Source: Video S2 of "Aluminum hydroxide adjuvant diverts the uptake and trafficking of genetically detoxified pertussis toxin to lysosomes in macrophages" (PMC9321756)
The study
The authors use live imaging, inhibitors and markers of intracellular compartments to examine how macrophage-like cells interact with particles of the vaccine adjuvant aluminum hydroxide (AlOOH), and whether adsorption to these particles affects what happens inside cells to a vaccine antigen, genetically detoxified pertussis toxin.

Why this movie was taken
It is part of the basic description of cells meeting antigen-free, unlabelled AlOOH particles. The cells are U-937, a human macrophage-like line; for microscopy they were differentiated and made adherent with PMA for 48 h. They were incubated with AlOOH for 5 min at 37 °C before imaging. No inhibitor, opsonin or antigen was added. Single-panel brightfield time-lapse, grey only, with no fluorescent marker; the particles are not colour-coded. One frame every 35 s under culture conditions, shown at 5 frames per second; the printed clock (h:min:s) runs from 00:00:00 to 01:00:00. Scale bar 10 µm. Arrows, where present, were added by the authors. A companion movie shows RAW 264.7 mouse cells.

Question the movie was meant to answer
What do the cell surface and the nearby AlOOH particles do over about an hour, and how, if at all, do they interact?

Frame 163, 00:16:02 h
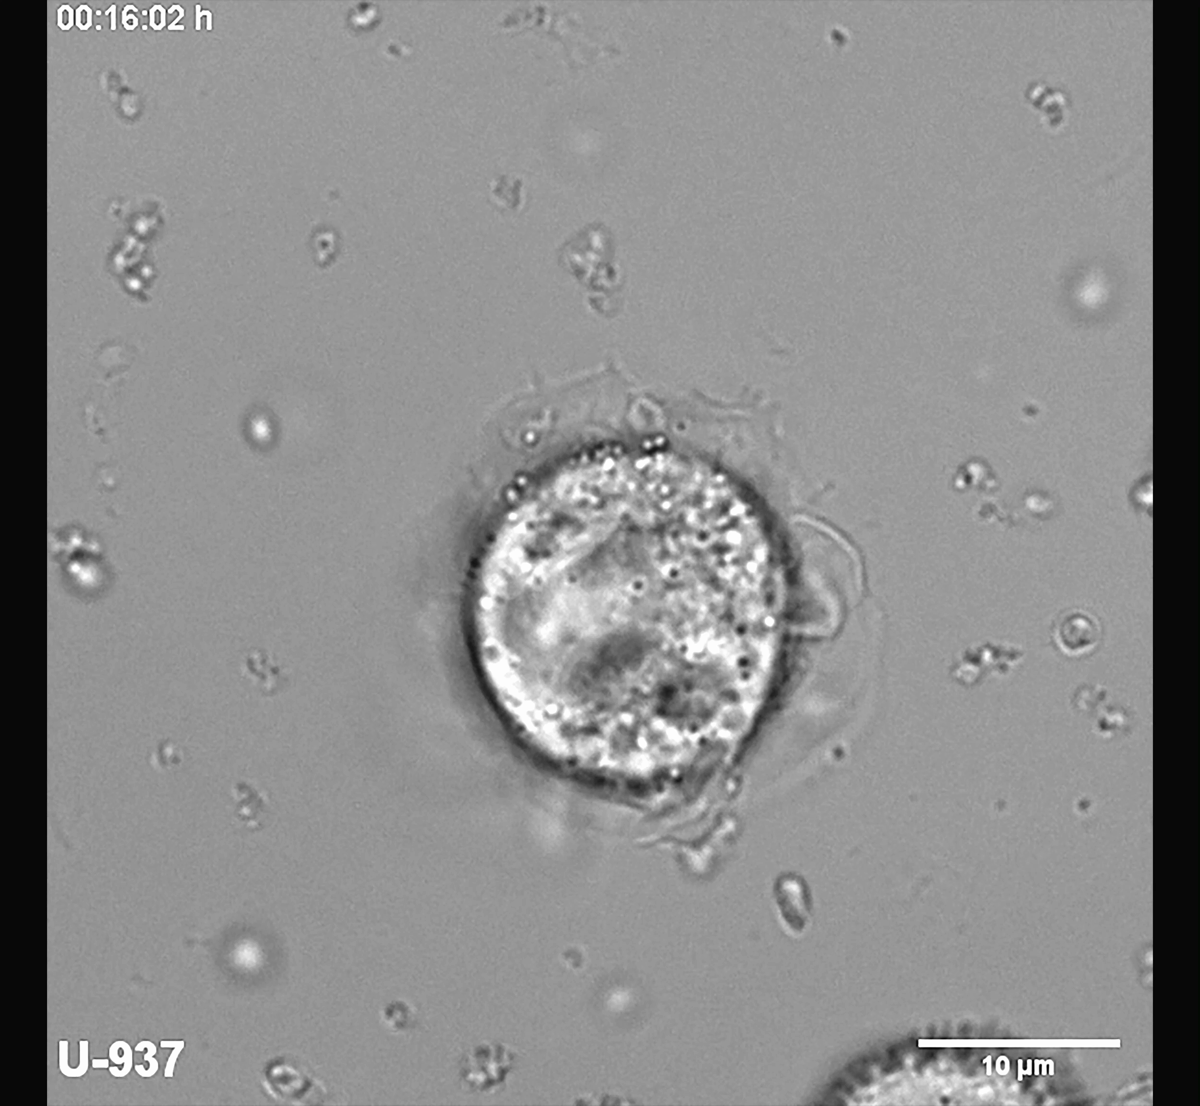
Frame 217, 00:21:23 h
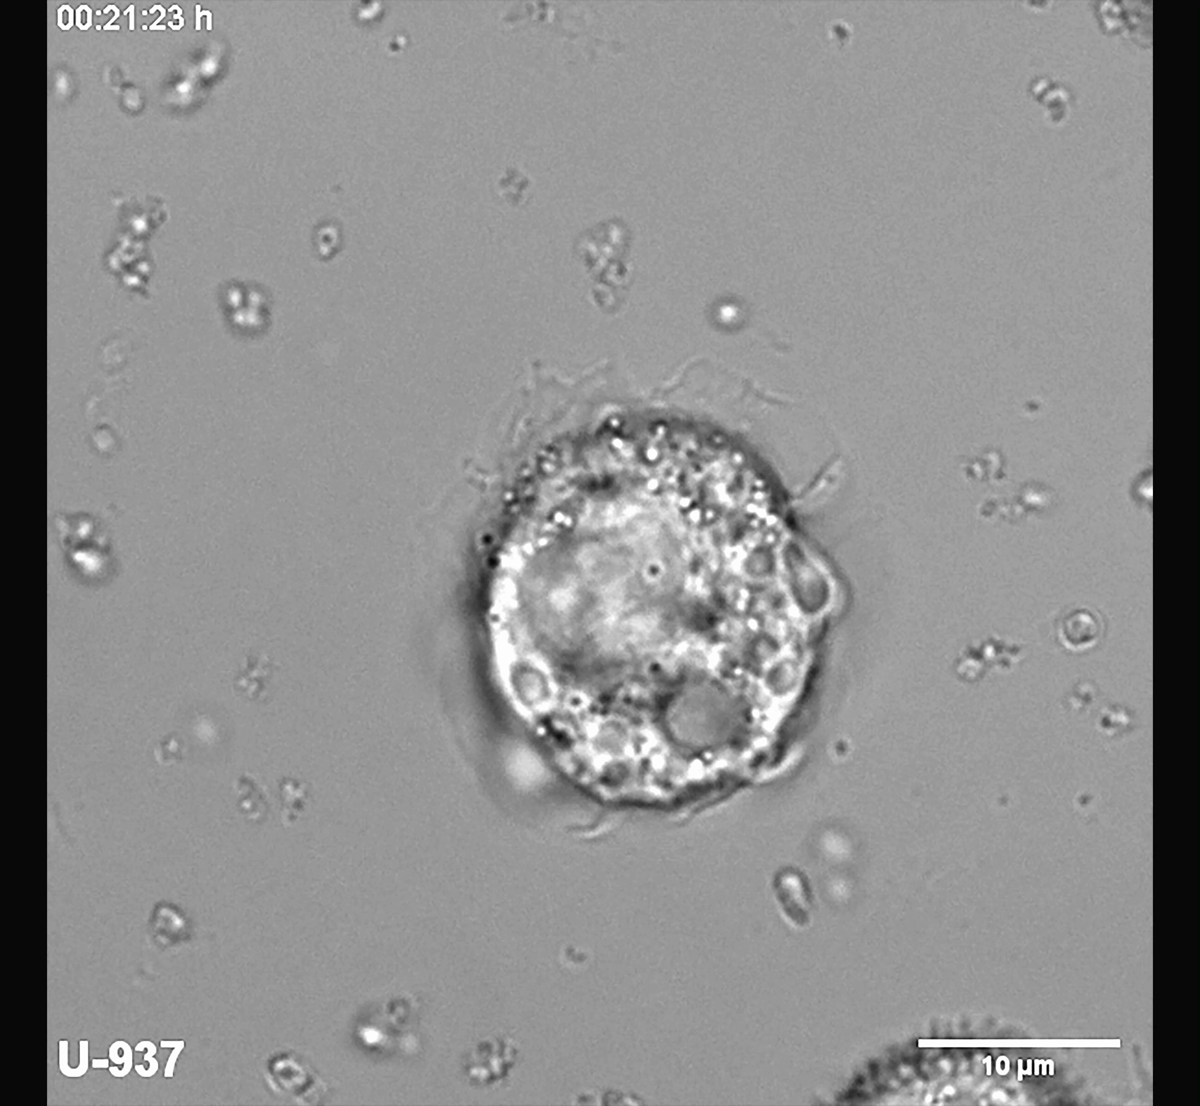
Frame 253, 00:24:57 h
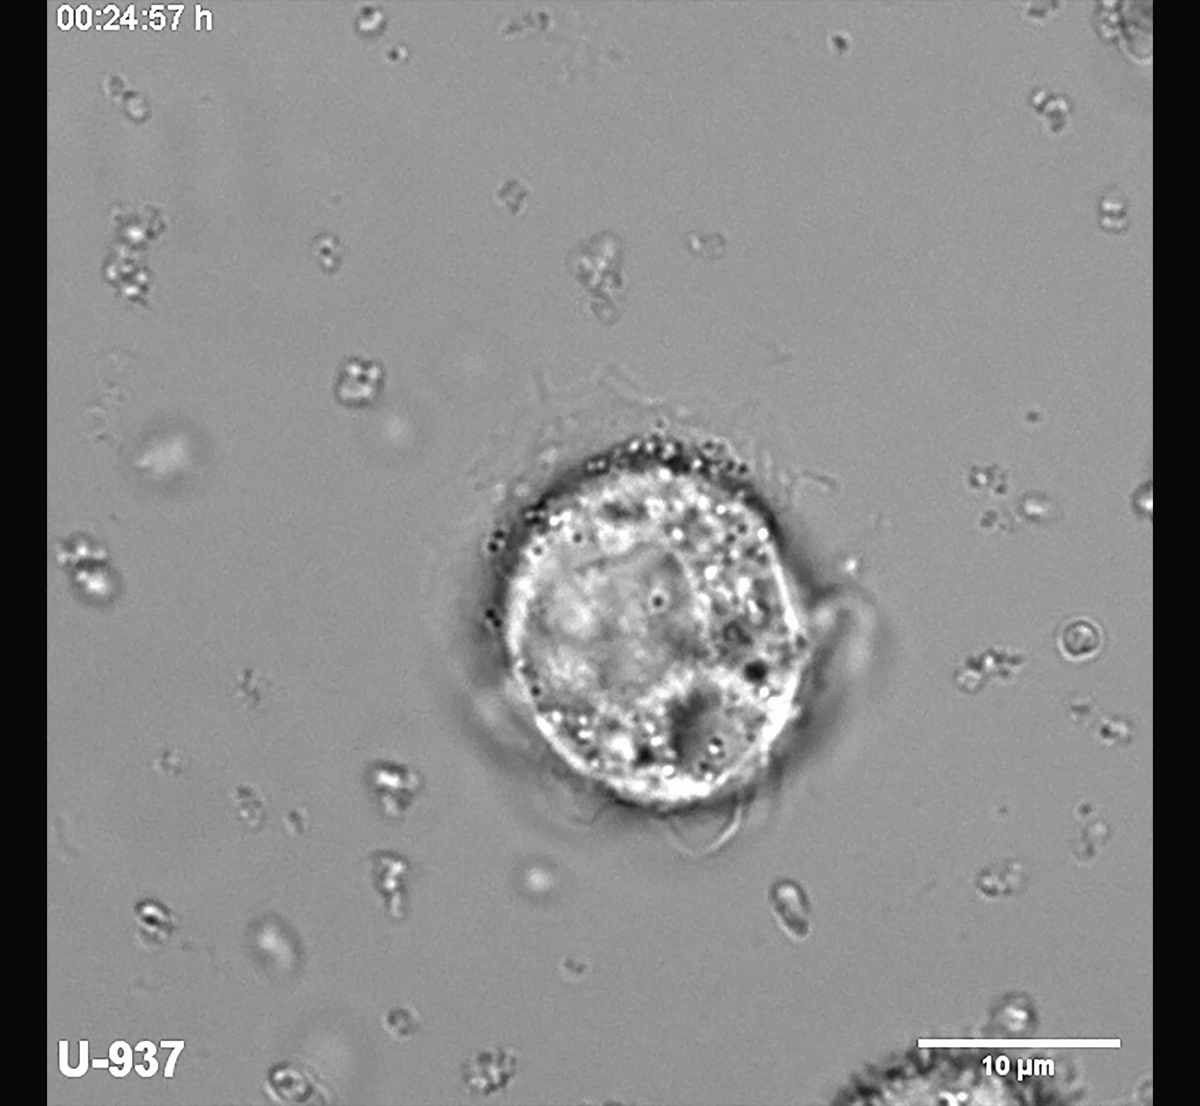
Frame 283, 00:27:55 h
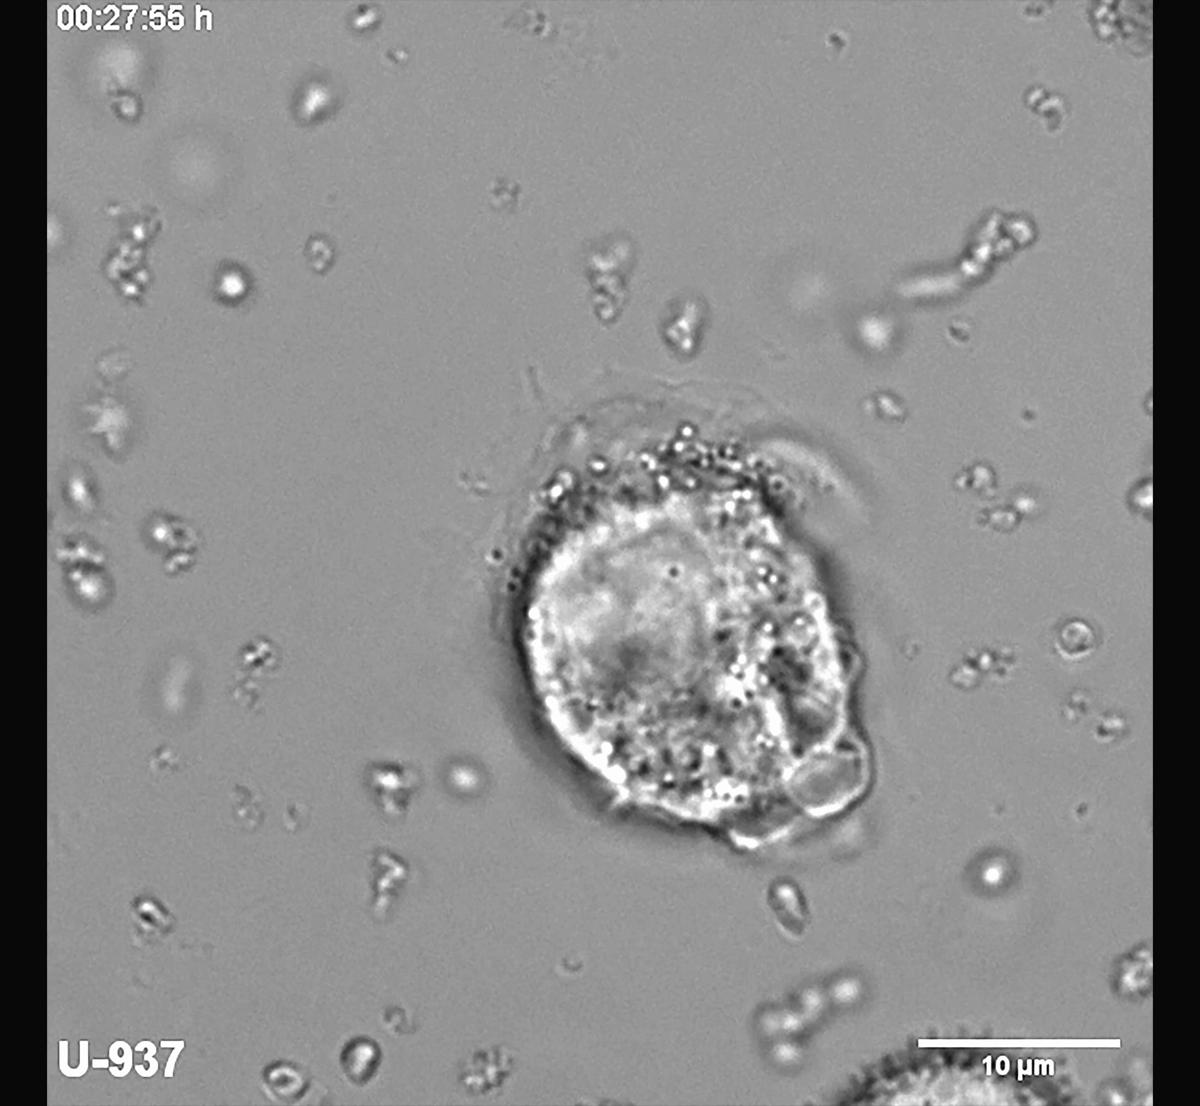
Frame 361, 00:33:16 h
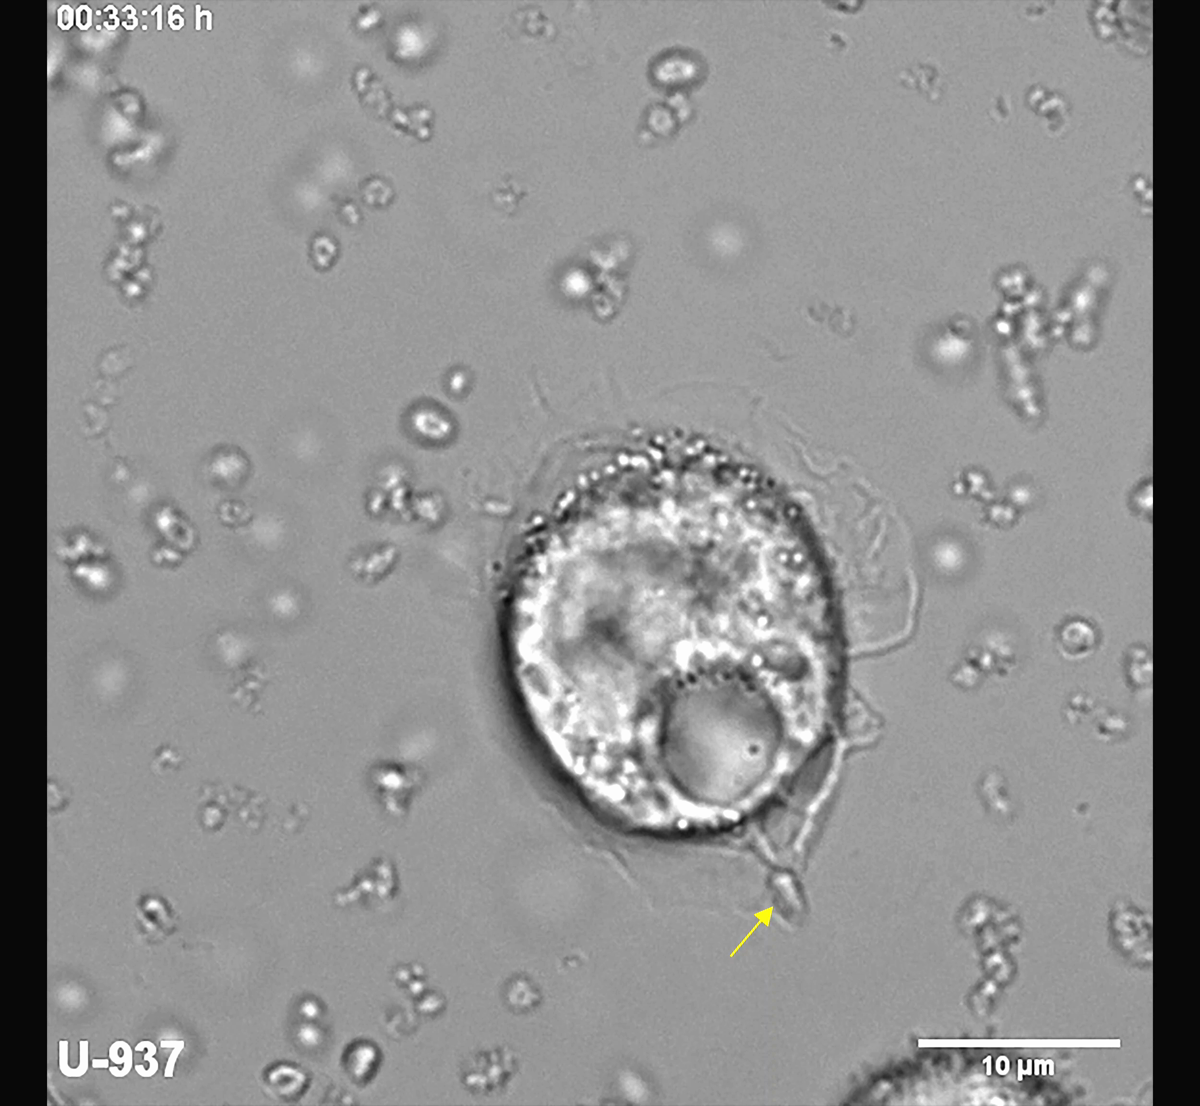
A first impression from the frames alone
Fine granules gather into a persistent cap outside the upper cell edge. Frames: granules are scattered in the early cell, line the upper rim from about 16 min, stand as raised clumps outside the bright edge at 36:14, and are still a tight clump there at 01:00:00. The cap stays on one side while the body makes a net shift of about 6 µm away from it. Established: cross-linked or particle-bound surface components can be swept rearward by cortical actin and membrane flow into a cap. Inference: positively charged AlOOH fragments might be sorted to a trailing pole and held outside for tens of minutes instead of being ingested. The granules could instead be the cell's own vesicles or surface blebs.

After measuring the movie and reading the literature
Fine grains gather at one macrophage edge
In one human macrophage-like cell filmed for an hour, tiny bright grains gathered at one edge; what they are was not tested, though their look fits the cell's own granules somewhat better than vaccine-adjuvant particles.

The tests that would identify the grains come first because they are missing: no labelled adjuvant, membrane dye, organelle dye or particle-free control exists for this view. The finding is one cell (1 of 1 fully visible, 1 of 2 in the frame; the neighbour's visible arc gains no cap).

What is seen is real. Grains scattered early become concentrated along the upper edge from about 12-20 minutes, stand out as rough clumps at 36-38 minutes and end as a tight group at the upper left. The upper sector holds 21% of rim spots early, where 25% would be even, and 56% at 34-40 minutes. Its count rises from 19 to 52 per image, then falls to 31. A mean-vector measure of bright spots shows no clear trend. The body moves 6.5 µm in the hour.

Whether these are adjuvant fragments cannot be told. Some measurements favour the cell's own granules: similar grains lie inside at frame 1, strong interior grains become fewer as the cap forms, and cap grains are stronger than free adjuvant at one threshold, 8.4% against 0.14% above the same high mark. In the labelled U-937 movie, 0-6 labelled objects touch the rim in four sampled frames, a weak test with one plane and 17 minutes. Other measurements go the other way: grain widths overlap with free adjuvant substructure, small free objects near half a micrometre exist, the authors' size curve is weighted by volume and can hide small pieces, cap grains are brighter than early interior grains as well, and particles settle as the cap grows. I put own granules at 60%, adjuvant at 25%, blebs or beads at 15%.

"Outside" is untested: a lamella extends beyond the dark outline here. "Trailing" came out against: the cap lies about 50° from the pole opposite net motion, and window by window the two do not follow each other. Flow was not measured. Known work cuts both ways: viruses ride filopodia to the cell body, while beads on detached Dictyostelium stay put.

The passages of the paper that I read do not mention the cap, although Figure 1a stills from this movie show it. What is left as new is a description of one cell, so interest is low.

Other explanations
1. AlOOH fragments held outside in a surface cap: about 25%. For: overlapping width, small free objects, rising particle number, external-looking clumps, a few labelled particles at RAW cell edges. Against: stronger contrast than free AlOOH, similar grains inside at frame 1, no equivalent row in S4 (weak test).
2. Surface blebs, microvesicles or retraction beads: about 15%. For: the neighbour has a dark beaded rim at frame 1 that fades later. Against: cap grains look like interior grains.
Transport to a trailing pole (either identity): not shown. Whole-hour rear pole is about 157° and the cap about 50° from it at its height; window rear angles after frame 163 are 176, 133, 198, 161, 256° against cap angles 99, 81, 108, 112, 129°. The test came out against a close match. Grain flow was not measured.
Focus or stage artefact as the whole cause: below 5%, since upper counts rise in absolute terms.

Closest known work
Opened: PMC9321756 (source; same movie, grains visible, no cap reported in what I read). PMC2518865 (in part): the nearest opened result for the surface reading; viruses outside the membrane move along filopodia to the HeLa cell body by actin retrograde flow; it shows transport, not prolonged retention at one pole. PMC12849310 (in part): beads on detached Dictyostelium show no net displacement despite cortical flow, a warning against assuming rearward sweep.
Abstract only: PMC13503823, endo-lysosomes gather at the T-cell uropod, nearest to the organelle reading but labelled and in another cell type; PMC8746766 and PMC4813320, cargo kept at the macrophage surface.
Left as new: only an uncommented, one-cell description of grains gathering at one edge of a U-937 cell. Five searches found no polar AlOOH cap.

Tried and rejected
Mean-vector R of bright rim spots showed no clear trend (0.14-0.34) and does not by itself support the cap; sector counts do. Gaussian-fit widths were unreliable and replaced by radial profiles. The first contrast comparison used unequal thresholds favouring the cap; redone at one threshold. Size was dropped as an identity test because widths overlap. Phase correlation for late drift failed. Single-grain tracking was not attempted (crowding, 35 s spacing), and the break-up or arrival of individual particles was not followed. S4's printed scale gives a much smaller cell than S2, so sizes were not compared across movies.

